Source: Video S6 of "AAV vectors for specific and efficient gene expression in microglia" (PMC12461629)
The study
The authors design AAV vectors meant to express genes in microglia of the mouse brain, using a mouse Iba1 promoter and microRNA target sequences placed around the WPRE element, and test whether the labelled cells can be used for live imaging.

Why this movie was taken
It is part of the live imaging of cell shape. Wild-type C57BL/6J mice received AAV carrying GFP in the motor cortex; 3–4 weeks later, acute coronal slices (250–300 µm) were imaged at room temperature on a spinning-disk confocal. The single grey channel is GFP, a label of cell shape and not a calcium sensor. This is one focal plane, so parts of a cell above or below it are not seen. ATP (100 µM) is added to the bath during the recording. Images were taken every 2 s; playback is 60 frames per second, 120 times real time. Drift was corrected by software, which can leave black edges. Scale bar 10 µm. No clock is visible in the first or last frame.

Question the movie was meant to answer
What, if anything, changes in the GFP signal within this focal plane before and after ATP is applied?

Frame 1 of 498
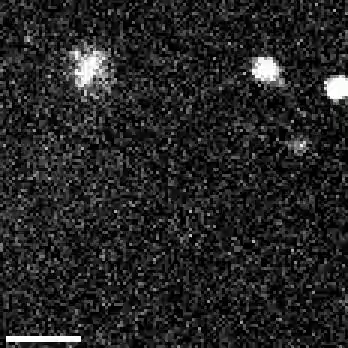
The system is a patch of living motor cortex in which microglia, the brain's resident immune cells, are meant to make GFP from an Iba1-promoter AAV, with microRNA target sites to suppress expression in other cell types. GFP fills the cytoplasm, so it reports where cell parts lie, not calcium or receptor activity. In intact brain, microglia keep a fairly stable soma while fine branches continually extend and retract. ATP leaking from damaged cells is known to act on their P2Y12 receptors, coupled to Gi, and to drive actin-based process growth toward the source. Here ATP will arrive through the bath, so cells may meet a broad rise or a gradient from the slice surface rather than a point source.

At the start, presumably before ATP, the plane holds only a few separate GFP-filled profiles: two compact, bright ones about 3–4 µm across, a broader, more diffuse one, and a faint small one. Most are small for a whole microglial soma, so they are probably thick processes, swollen tips or edges of somata crossing the plane; one frame cannot settle which, or whether they share a cell. No branched arbor stands out, and the central tissue has no GFP structure above noise, leaving room to detect any process that enters.

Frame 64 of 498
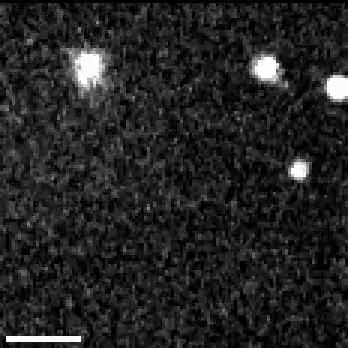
One GFP-filled cell part is moving into this plane while its neighbours stay in place, as expected of a motile microglial process among steadier structures. For about the first minute the small, faint profile wavers back and forth over 1–2 µm, dimming as it draws back toward the bright pair. Then, within about 24 s, it advances about 2.7 µm away from the pair and its peak signal nearly triples, becoming a compact body 2–3 µm across that afterward only hovers within about 1 µm. GFP synthesis is far too slow for this, so more GFP-filled cytoplasm must have entered the plane, probably a swollen process tip. The advance, near 7 µm/min, is several times the roughly 1–1.7 µm/min reported for processes growing toward ATP in slices [PMC10929239], so a tip swinging or tilting into focus probably adds to actin-driven growth.

The broader profile also grows brighter and more compact, so a slight focus shift along slanted processes could contribute. The two bright profiles hold position and size, arguing against sideways drift, and one keeps a short thin extension that probably continues out of plane. Nothing marks ATP arrival, so this may be baseline motility, and the central tissue remains empty.

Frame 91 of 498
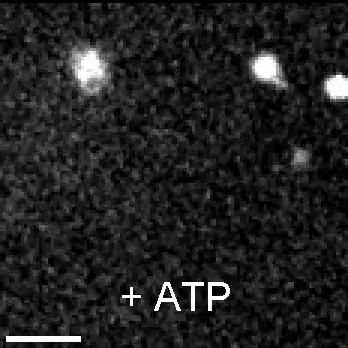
The small GFP-filled cell part gives back its earlier advance and then probes back and forth, which looks like baseline surveying. It recoils about 1.7 µm within 6 s and dims, then twice creeps or surges about 1 µm outward again, once regaining almost its full brightness, and each time falls back and dims within a few seconds. Bright neighbours hold position and intensity, so bleaching or sideways drift cannot explain this; cytoplasm is probably leaving and re-entering the plane. The first recoil, near 17 µm/min, is fast for actin-driven growth, so a process flexing or tilting through focus, or cytoplasm shifting between swellings, is also possible. The earlier note's tip advance was therefore at most temporary.

The thin extension from one bright profile fades, then returns slightly longer, a fluctuation that could reflect growth or focus.

ATP is marked only at the end. The last recoil spans that mark but repeats ones from before it, so it is not evidence of a response. No new process has entered the central tissue; ATP must still diffuse into the slice.

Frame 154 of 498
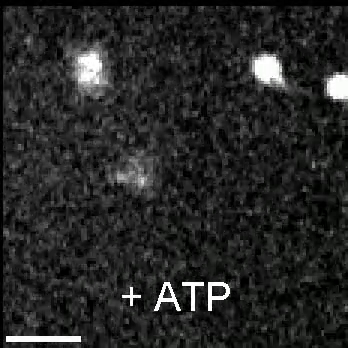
Within about 2 minutes of the ATP mark, two GFP-filled cell parts change place, the first events here that fit a response to ATP. The small probing profile goes first: within about 20 s it leaves the site where it had been beating. Faint signal then appears about 4 µm nearer the field's edge, and by about 40 s a dim profile sits at the edge itself, some 7 µm from the old site, for roughly a minute. One tip swinging out of its baseline beat would explain this sequence, although its signal is close to noise for several seconds and a second tip is possible.

GFP-filled cytoplasm then enters central tissue that had been empty. The patch is undetectable about 85 s after the mark, faint by about 105 s, then brightens into a ragged area roughly 4–5 µm across. No visible process links it to the broader profile about 15 µm away, so it probably arrives from above or below the plane. A broad, uneven shape suggests a spreading process tip, perhaps driven by P2Y12 signalling to actin, with the delay allowing ATP to diffuse in; neither is measured here. The broader profile dims, then partly recovers, so axial drift could contribute, and the near-saturated bright pair would hide modest dimming. Without controls, the timing cannot establish that ATP caused either change.

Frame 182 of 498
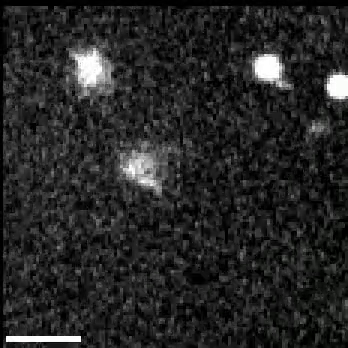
The newly arrived microglial cell part stays in the plane and keeps remodelling its edge, more like a ruffling, spreading process tip than a brief flicker. Over 56 s its GFP area brightens overall and widens to roughly 5–7 µm, but its outline changes between a compact patch, a crescent and a broad sheet. Arms a few micrometres long appear twice on one side and are gone within about 10 s, then the opposite edge sharpens to a point. Such quick turnover suggests actin-driven lamellae or short protrusions sweeping through focus. Its centre shifts only about 1 µm, so there is no sustained directed travel.

A small, faint profile sharpens near the bright cell part at the field's edge, about 4 µm inside that edge and about 6 µm from the site probed before ATP. If it is the earlier probing process, it has moved to a new station rather than withdrawn; the old site stays empty. The broader profile also brightens, while the two bright profiles stay fixed. Disappearance of the ATP label does not show washout, and slow focus drift remains possible.

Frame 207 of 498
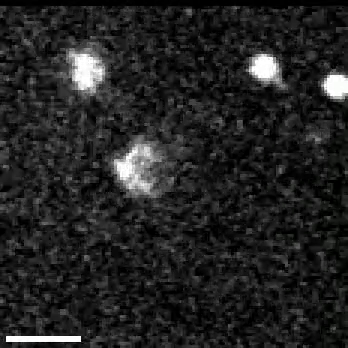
The cell part that arrived after ATP is still spreading and now looks cupped, with GFP-filled cytoplasm around a dimmer centre. Its pointed arm lengthens by about 1–2 µm over the first 16 s, and a second bright arm then appears opposite it, leaving a notch between them. Over the next 20 s the arms shorten or merge into a rounded outline about 7–8 µm across, brightest on the side away from the notch. This suggests actin-driven ruffles folding into a curved sheet. Microglia elsewhere form such ruffles and cups during ATP stimulation or engulfment, but no cargo or closing vesicle is visible here.

At this size, a soma edge rising into focus, with cytoplasm around a dimmer nucleus, is also possible, so the earlier process-tip reading is less secure. The part still does not travel. The small profile brightens, then fades again, while the bright and broader profiles persist, so strong remodelling remains local.

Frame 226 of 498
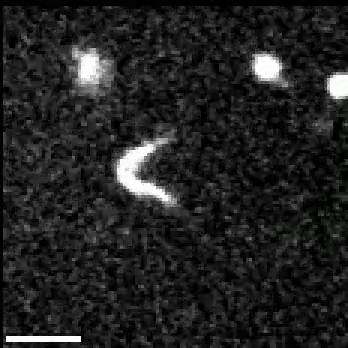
The microglial part that arrived after ATP now opens from a filled cup into a sharp, two-armed V, as if a curved sheet of cytoplasm were spreading outward. Within about 6 s, GFP concentrates into a crescent. Over the next 10–15 s the hollow clears nearly to background, then both arms lengthen and diverge while the bend stays in place. By the end each arm is roughly 7–8 µm long, though one tip is blurring.

The arms gain about 6–7 µm/min, faster than typical process growth. Probably actin-driven extension combines with a tilted sheet or two branches swinging into focus. The part could be wrapping an unlabelled neighbour, but its mouth widens rather than closes, so engulfment is not shown.

The empty hollow weakens the earlier soma reading, because free GFP normally enters nuclei. The small profile brightens and fades again, the broader one fluctuates, and the bright pair holds steady, so the sustained reshaping remains local.

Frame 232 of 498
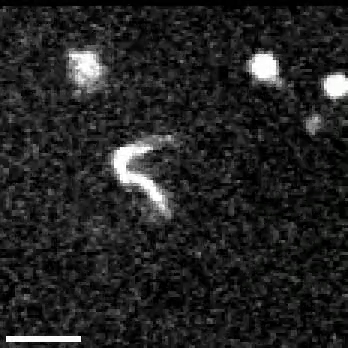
The two-armed microglial part now bends more than it grows, so its rapid arm extension has paused. Over 12 s the arm pointing away from the broader profile pivots by roughly 15 degrees. Its tip sweeps nearly 2 µm, but its length changes by less than 1 µm. The other arm flattens, and its outer half fades and returns only as a dim strand, probably because it tilts out of the plane or thins. The bend shifts about 1 µm toward the broader profile, beyond the roughly 0.4 µm displacement shared by the bright pair, so the part itself is deforming.

This supports the earlier idea that arms swinging through focus contributed to their apparent fast growth. Actin and myosin could be flexing a thin sheet or pair of branches, but GFP reports neither. The arms still do not close around anything.

The small profile reappears within about 4 s and persists, extending its intermittent visits, while the broader one loses its bright core. Neither change is clearly directed by ATP.

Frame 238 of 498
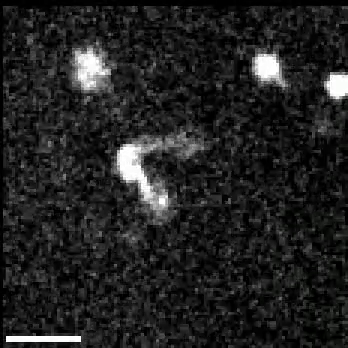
The two-armed microglial part now gathers cytoplasm at its bend while its arms thin and fan out. Over 12 s the bend thickens to about 3 µm. The arm pointing away from the broader profile pivots further, shortens slightly and develops a diffuse tip with one bright spot, perhaps a small ruffle or fold.

The other arm dims into a broad, ragged veil that reaches about 3 µm farther than before, after allowing for the roughly 0.5 µm shift shared by the bright pair. Most of that gain appears within the first 2 s and then fluctuates, too fast for actin polymerization. A thin sheet tilting into the plane is more likely, perhaps with cytoplasm redistributed by contraction. The frayed tips favour flexible lamellae over two stiff branches, and the hollow stays open, so engulfment is still not shown.

The small profile fades, briefly returns and fades again, so its earlier persistence was temporary. The bright pair's steadiness keeps this remodelling local, but does not tie it specifically to ATP.

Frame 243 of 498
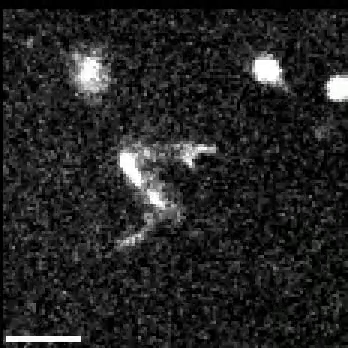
The microglial part that arrived after ATP is changing from a veiled V into a longer, branched outline as cytoplasm thins at its bend. Over 10 s the bend narrows from about 3 to 2 µm, and the arm beside it becomes a chain of bright segments. The ragged veil on the other arm condenses into a fork with prongs about 2–3 µm long, while its outermost reach gains only about 1 µm. Probably the sheet is folding or drawing into finger-like protrusions, with actin a likely driver.

Beyond the first arm's tip, a strand roughly 7 µm long turns back at an angle. Its far end was barely detectable at the start and became visible before the link to the arm sharpened, so it probably rose into focus rather than growing outward. These sharper branches weaken the earlier preference for lamellae; a mixed sheet and branches now fits better. The bright pair shifts together by about 0.5 µm without reshaping, and the small profile only flickers.

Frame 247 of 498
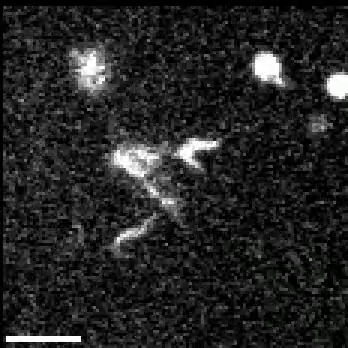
The microglial part that arrived after ATP again gathers cytoplasm at its bend while its outer branches become more distinct. Over 8 s the narrow bright bend broadens into a mottled patch roughly 5–6 µm across, mostly in the last 4 s, as the adjoining arm thins and dims. Cytoplasm may be flowing back toward the bend, or a folded sheet may be turning flat into the plane; the bend has now thickened, thinned and spread within about 30 s, suggesting reversible remodelling.

The fork brightens and its shorter prong gains about 1–1.5 µm, while its link to the bend fades to a gap. That is probably an out-of-focus bridge, since nothing shows the fork detaching.

The angled strand behaves as a side branch rather than a tip turning back: midway through, it joins the arm's side, with the arm tapering several micrometres beyond. Its link then dims, but its far end barely moves. The bright pair shifts together by only about 0.4 µm, so the reshaping remains local.

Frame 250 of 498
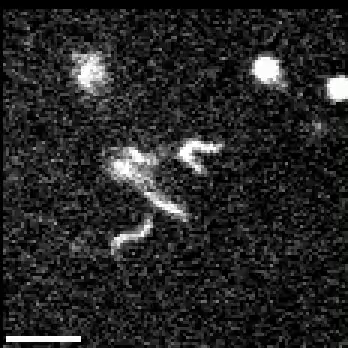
The microglial part that arrived after ATP is folding at its bend while the adjoining arm firms up again, so the outline changes without real advance. Within 2 s the mottled bend separates into two lobes with dimmer cytoplasm between, and they remain to the end at 6 s. They are probably two ridges or edges of one folded sheet, although two overlapping branches are possible.

The arm's broken, blurred segments become a straight, sharp rod about 6 µm long. Its tip gains little, because the bright part now fills the faint taper seen before. The arm begins to sharpen while the bend is still bright, which weakens simple flow of cytoplasm between them and favours tilting into focus.

The angled strand kinks near the arm, again with no visible link, and the fork's shorter prong thickens slightly. These branches look flexible and largely formed. The bright pair shifts together by only about 0.4 µm, and the small profile brightens, then nearly vanishes.

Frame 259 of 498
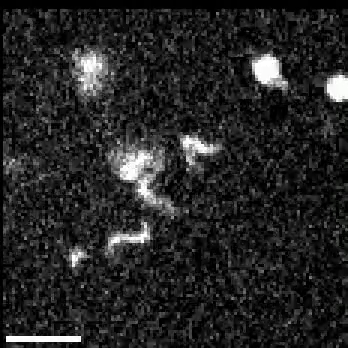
The microglial part that arrived after ATP keeps refolding its bend and loses visible reach along its arms. The two lobes last only seconds: they briefly outline a ring, then merge into a mottled patch that becomes densest beside the arm. That favours one flexible sheet folding through focus over two separate branches. The arm stays a fairly straight rod for about 14 s. Then, within the last 4 s, it kinks at its base and dims outward, and its visible tip pulls back about 1.5–2 µm, by retraction or by tilting out of the plane. The fork's shorter prong also thins and fades.

The angled strand flattens its middle but keeps its hooked ends. About 4–5 µm beyond it, where only a faint smudge had flickered, a compact spot 1.5–2 µm across becomes clear within roughly 4 s. This is probably a bulbous process tip entering focus, perhaps of the same branch, though no link is visible.

A second entry begins elsewhere: a dim patch of GFP-filled cytoplasm emerges near the opposite field edge, about 17 µm from the bend, in tissue that was empty before. The bright pair barely shifts and the small profile flares and fades, so parts well apart are entering the plane while the pair stays steady.

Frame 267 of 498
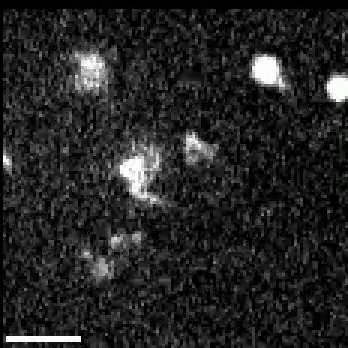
The microglial part that arrived after ATP draws its cytoplasm into a denser core while its outer branches lose definition. Over 16 s the bend's bright, mottled area briefly loops around a dimmer gap, then merges with the arm's base into one band about 5 µm long. The arm's tip fans and tapers but neither recovers nor loses much more reach. The fork's prongs blur into a dim triangular web, again favouring a thin sheet whose edges can look like branches.

The angled strand stays sharp for about 2 s, then fades into two spots. As it fades, a faint tail extends from its end toward a new 2 µm spot, while the compact spot beyond it nearly vanishes about 3 µm away. This modestly supports one continuous branch tilting through focus, though a second tip is possible.

The recent arrival on the far side of the newcomer roughly doubles in brightness within about 6 s, condenses against the field's edge and persists, while the small profile near the bright pair dims. Two separate cell parts are thus in the plane at once. The bright pair stays fixed, so neither bleaching nor a large shared drift explains the reshaping; it is still not proof that ATP drives it.

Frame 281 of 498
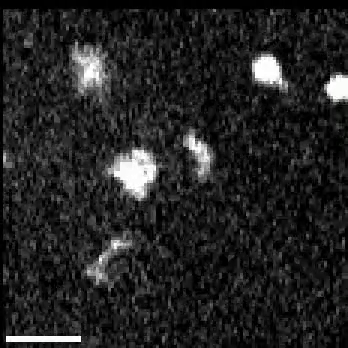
The microglial part that arrived after ATP loses its arm beside the bend and gathers into a compact, GFP-filled body, while its neighbours resolve into thin branches. The arm's tail vanishes within about 10 s. A dim gap then persists in the mottled core until it fills over the last 6–10 s, leaving an angular body 6–7 µm across. Actomyosin contraction probably draws the sheet together, but brightening suggests that cytoplasm is also entering the plane; a soma edge is again possible.

The fork's web narrows into a rod about 7 µm long, then curls within the last 4 s, so a thin sheet seems to be folding or rolling. The angled strand's separate spots join into one line with a splayed foot, strengthening the earlier single-branch reading.

The small profile near the bright pair leaves its station of the past few minutes: it dims and slides about 3 µm back toward the site it probed before ATP. The part at the opposite edge stays bright, and the broader profile's edge becomes ragged, but the bright pair stays fixed, so several cell parts are moving independently of it. Neither contraction nor folding can be attributed specifically to ATP.

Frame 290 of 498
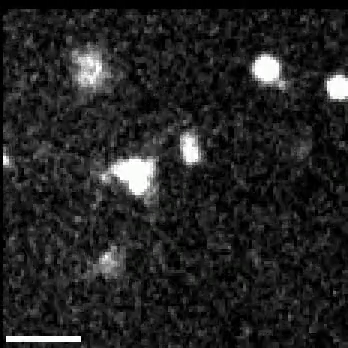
The microglial part that arrived after ATP and its neighbouring branches shorten into denser bodies, so the visible cell loses reach. The main body keeps a small dim gap for about 12 s. Within the last 6 s the gap fills and its rounded edge draws in by about 1 µm, leaving a solid wedge with a faint fringe and a short side projection.

The former fork first uncurls, then drops from about 7 to 4.5 µm. Its far end pulls back while it thickens and brightens, as if its cytoplasm were being packed into a stub by actomyosin contraction. The angled strand instead loses its upper end, straightens, then blurs into a dim patch, which is better explained by leaving focus.

The small profile completes its slide and shows as a faint spot below the bright pair, at the near end of the stretch it probed before ATP. The simplest reading is one tip returning to its old beat while the newcomer draws in. The abrupt changes cluster in the last 6 s, so one cell may be retracting several branches together. A small focus shift is an alternative: the bright pair stays fixed, but its thin extension dims while the part at the opposite edge brightens.

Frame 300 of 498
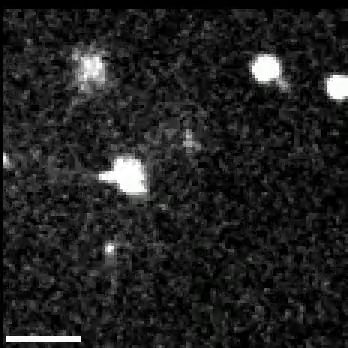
The microglial part that arrived after ATP stays gathered in a compact body about 5 µm across and reshapes its short edge projections, while the branches around it lose more visible reach. Over 20 s its side projection curves, merges into a broad shoulder, then sharpens into a spike about 2 µm long. A spur on the opposite side lasts only seconds. Actin probably builds and dismantles these while myosin keeps the body drawn in, though near-saturated GFP hides its internal structure.

The former fork's stub shrinks from about 4.5 to 2 µm within 10 s, tilts, rounds up and nearly vanishes in the last 4 s. Packing of cytoplasm, suggested earlier, therefore cannot be the whole story: the branch must have withdrawn or tilted out of the plane. A faint arc briefly runs from it toward the body, modestly supporting an out-of-focus bridge.

The angled strand's patch disperses, then returns as a spot about 1 µm across, nearer the body. The bright pair holds still, but its thin extension clears again, so slight focus changes remain possible.

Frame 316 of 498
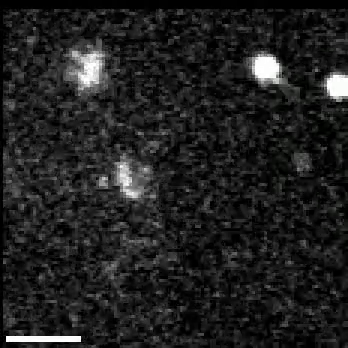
The microglial part that arrived after ATP now loses GFP-filled cytoplasm from the plane, and its compact body thins into changing sections. Its near-saturated core turns mottled within about 10–12 s and shows a dim gap by 16 s. It narrows to a slanted bar about 5 µm long at 26 s, then ends as a faint crescent around a hollow. The place stays the same but the section keeps changing, so a folded sheet is probably withdrawing or tilting out of focus. That weakens the soma alternative and shows the earlier compaction did not last.

A thin strand repeatedly links the body toward the former fork, strengthening the out-of-focus-bridge reading. The angled strand's spot extends into a rod 6–7 µm long by 16 s, shortens, then nearly vanishes.

The part at the field's far edge stays bright for about 10 s, opens into a thin arc along the edge as the core thins, and fades within another 15 s. Two sites nearly 20 µm apart thus lose cytoplasm from the plane together, as expected if branches of one cell withdraw, or if focus shifts slightly. The broader profile only fluctuates, and the small tip below the steady bright pair flickers on at its pre-ATP site, so bleaching cannot explain the losses. ATP remains only a possible driver.

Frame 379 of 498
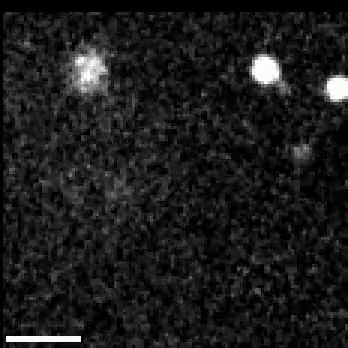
The microglial part that arrived after ATP leaves this plane, ending a visit of roughly 6–7 minutes. Its crescent shrinks to a ragged wedge within about 22 s, fades strongly by 42 s, and is lost in faint haze by about a minute, without moving sideways or returning. As the bright core shrinks, faint threads show that it joins the angled strand and reaches toward the former fork, so these were branches of one process system rather than separate visitors. They go too, so the whole structure has probably withdrawn or moved above or below the plane, where the haze may be its out-of-focus light. Microglia elsewhere degrade ATP with surface CD39, and adenosine acting at A2A receptors turns extension into retraction in inflamed microglia [PMC7290360]; neither is measured here.

The small tip below the bright pair repeats its pre-ATP behaviour. It advances about 2 µm and sharpens within 30 s, holds at the far end of its old range for about 25 s, then recoils nearly 2 µm within 6 s and dims. The broader profile and bright pair persist, so bleaching cannot explain the loss, though slow focus drift could contribute. The large remodelling here was transient, and local probing has resumed.

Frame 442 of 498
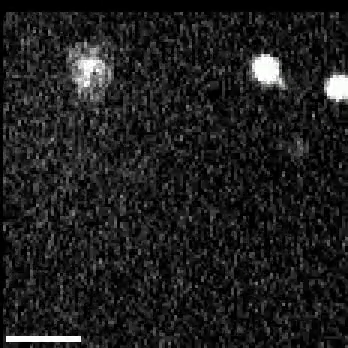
The microglial part that arrived after ATP stays out of the plane for another 2 minutes, so its remodelling here remains a transient episode. The faint haze at its former site falls back almost to its pre-ATP level without forming a new process, so the GFP-filled structure has probably withdrawn well away from focus rather than waiting just above or below it.

The small spot below the bright pair is still motile. It first draws back to a dim streak near the pair, then moves about 3–4 µm away over roughly 40 s as it sharpens, and returns about 2–3 µm and dims within about 20 s. This back-and-forth resembles a surveying process tip, but 5–9 µm/min is fast for actin-driven growth, so bending or tilting through focus probably adds to it. Near the broader profile a separate small spot comes into the plane, joins it as a thin tail 2–3 µm long, separates again and is gone after about 50 s, like another short process tilting through focus.

The bright pair is unchanged. Small-scale motility persists much as it did before ATP, so the missing newcomer does not mean the tissue has stopped responding or died.

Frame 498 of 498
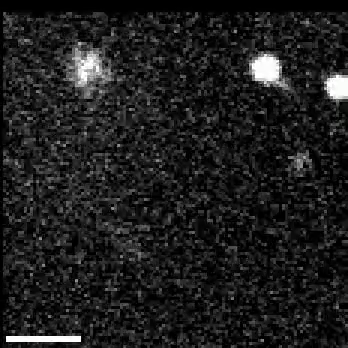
The microglial cell parts still visible go on probing locally, more than 13 minutes after the ATP mark, and at the very end a new GFP-filled streak begins to enter the central tissue. The small tip below the bright pair makes two out-and-back excursions of roughly 1–3 µm in under 2 minutes, over the same stretch as before ATP. It is brightest when farthest from the pair and dimmest when it draws back, so it probably slides or swings along a path tilted through focus. The thin extension from one bright profile only fluctuates by under 1 µm, as it did at baseline, and the broader profile fluctuates too.

The central streak is faint from about 22 s before the end, strengthens and reaches roughly 3 µm, lying where the angled branch had been. It persists to the last frame, so a process is coming back toward the plane, but the recording stops before it shows whether the large structure follows.

In this plane, then, small-scale motility occurs before and after ATP, while the large remodelling episode occurs only afterward and is transient. Timing fits purinergic signalling, but without a vehicle or P2Y12-blocked control this recording cannot establish it.

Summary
Microglia survey the brain by moving fine processes. Extracellular ATP is known to act on P2Y12 receptors and redirect these processes through actin. GFP here fills cytoplasm, so it shows only where cell parts cross one plane. During the baseline of about 3 minutes, a small process-like tip probes along a stretch of about 3 µm, with quick advances and recoils, while two bright profiles stay fixed and a broader one fluctuates. ATP is marked at 3:00. Within about 20 s the probing tip leaves its site; a similar profile then appears at the field's edge, settles about 6 µm from the old site, and slides back to it by about 9:30. From about 4:45, GFP-filled cytoplasm enters previously empty tissue and spreads, forming a cup 7–8 µm across by 6:50. It opens into a two-armed V by 7:30, refolds with side branches around 8:10, then gathers into a compact body by 9:40. Another part appears at the opposite edge from about 8:30 and is nearly gone by 10:30. The newcomer thins by 10:30, when faint threads show that its branches belong together, and is lost in haze near 11:30. Little travel accompanies this reshaping, so a flexible, branched sheet folding and tilting through focus, probably driven by actin and myosin, fits best. Small-scale probing continues to 16:34, and a faint streak re-enters the central tissue in the last 22 s.

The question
The movie answers this partly. What changes in this plane is clear: before ATP (frames 1 to about 90), motility is small and the central tissue is empty. After it, the probing tip abandons its site by frame 100, a large, branched, GFP-filled structure appears by frame 154, remodels strongly through frames 207, 247 and 290, shrinks by 316 and is gone by 379. Frame 498 resembles frame 1 apart from the faint central streak. The bright pair persists, arguing against bleaching or sideways drift. Three other ATP recordings of the same study, in other fields, show a comparable episode: existing processes swell, ruffle and sprout bulbs or curved sheets after the mark, motion rises about 1.7–2-fold, and both subside again. That makes chance entry less likely here. Whether ATP itself is the cause stays open in this movie alone: the baseline is short, there is no vehicle control, and axial movement is possible. The movie shows cytoplasm changing place, not new GFP synthesis or calcium signalling.

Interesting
1. The newcomer resembles a folding sheet: it changes from cup to V to compact body around nearly one site. In cultured microglia, ATP drives membrane ruffling through P2Y12, Gi and PI3-kinase [PMC11507850], which would suit this. It could also be sampling or wrapping an unlabelled neighbour. Confidence is moderate for a sheet, low for wrapping. Fast z-stacks with a membrane label and neuronal or vascular markers would test both.

2. Three separate sites change on overlapping schedules and then largely recover: the probing tip is displaced for about 6 minutes, the newcomer visits for 6–7 minutes, and the part at the opposite edge for about 2 minutes, although no washout is marked. ATP breakdown to adenosine, receptor desensitization or simple departure from focus could end the episode. Transience in this plane is certain; its mechanism is not, and the identity of the displaced tip rests on a dim, partly interrupted path. Volume imaging with an ATP sensor, non-hydrolysable agonist, and CD39, P2Y12 or A2A blockers, plus vehicle, would separate these.

3. Motility differs by place: the bright pair stays fixed while a small tip beside it probes until the end. The pair may be stable thick processes or another cell type. The contrast is clear; identity is uncertain. Tracing the volume and staining afterward for Iba1, P2Y12 and NeuN would resolve it.

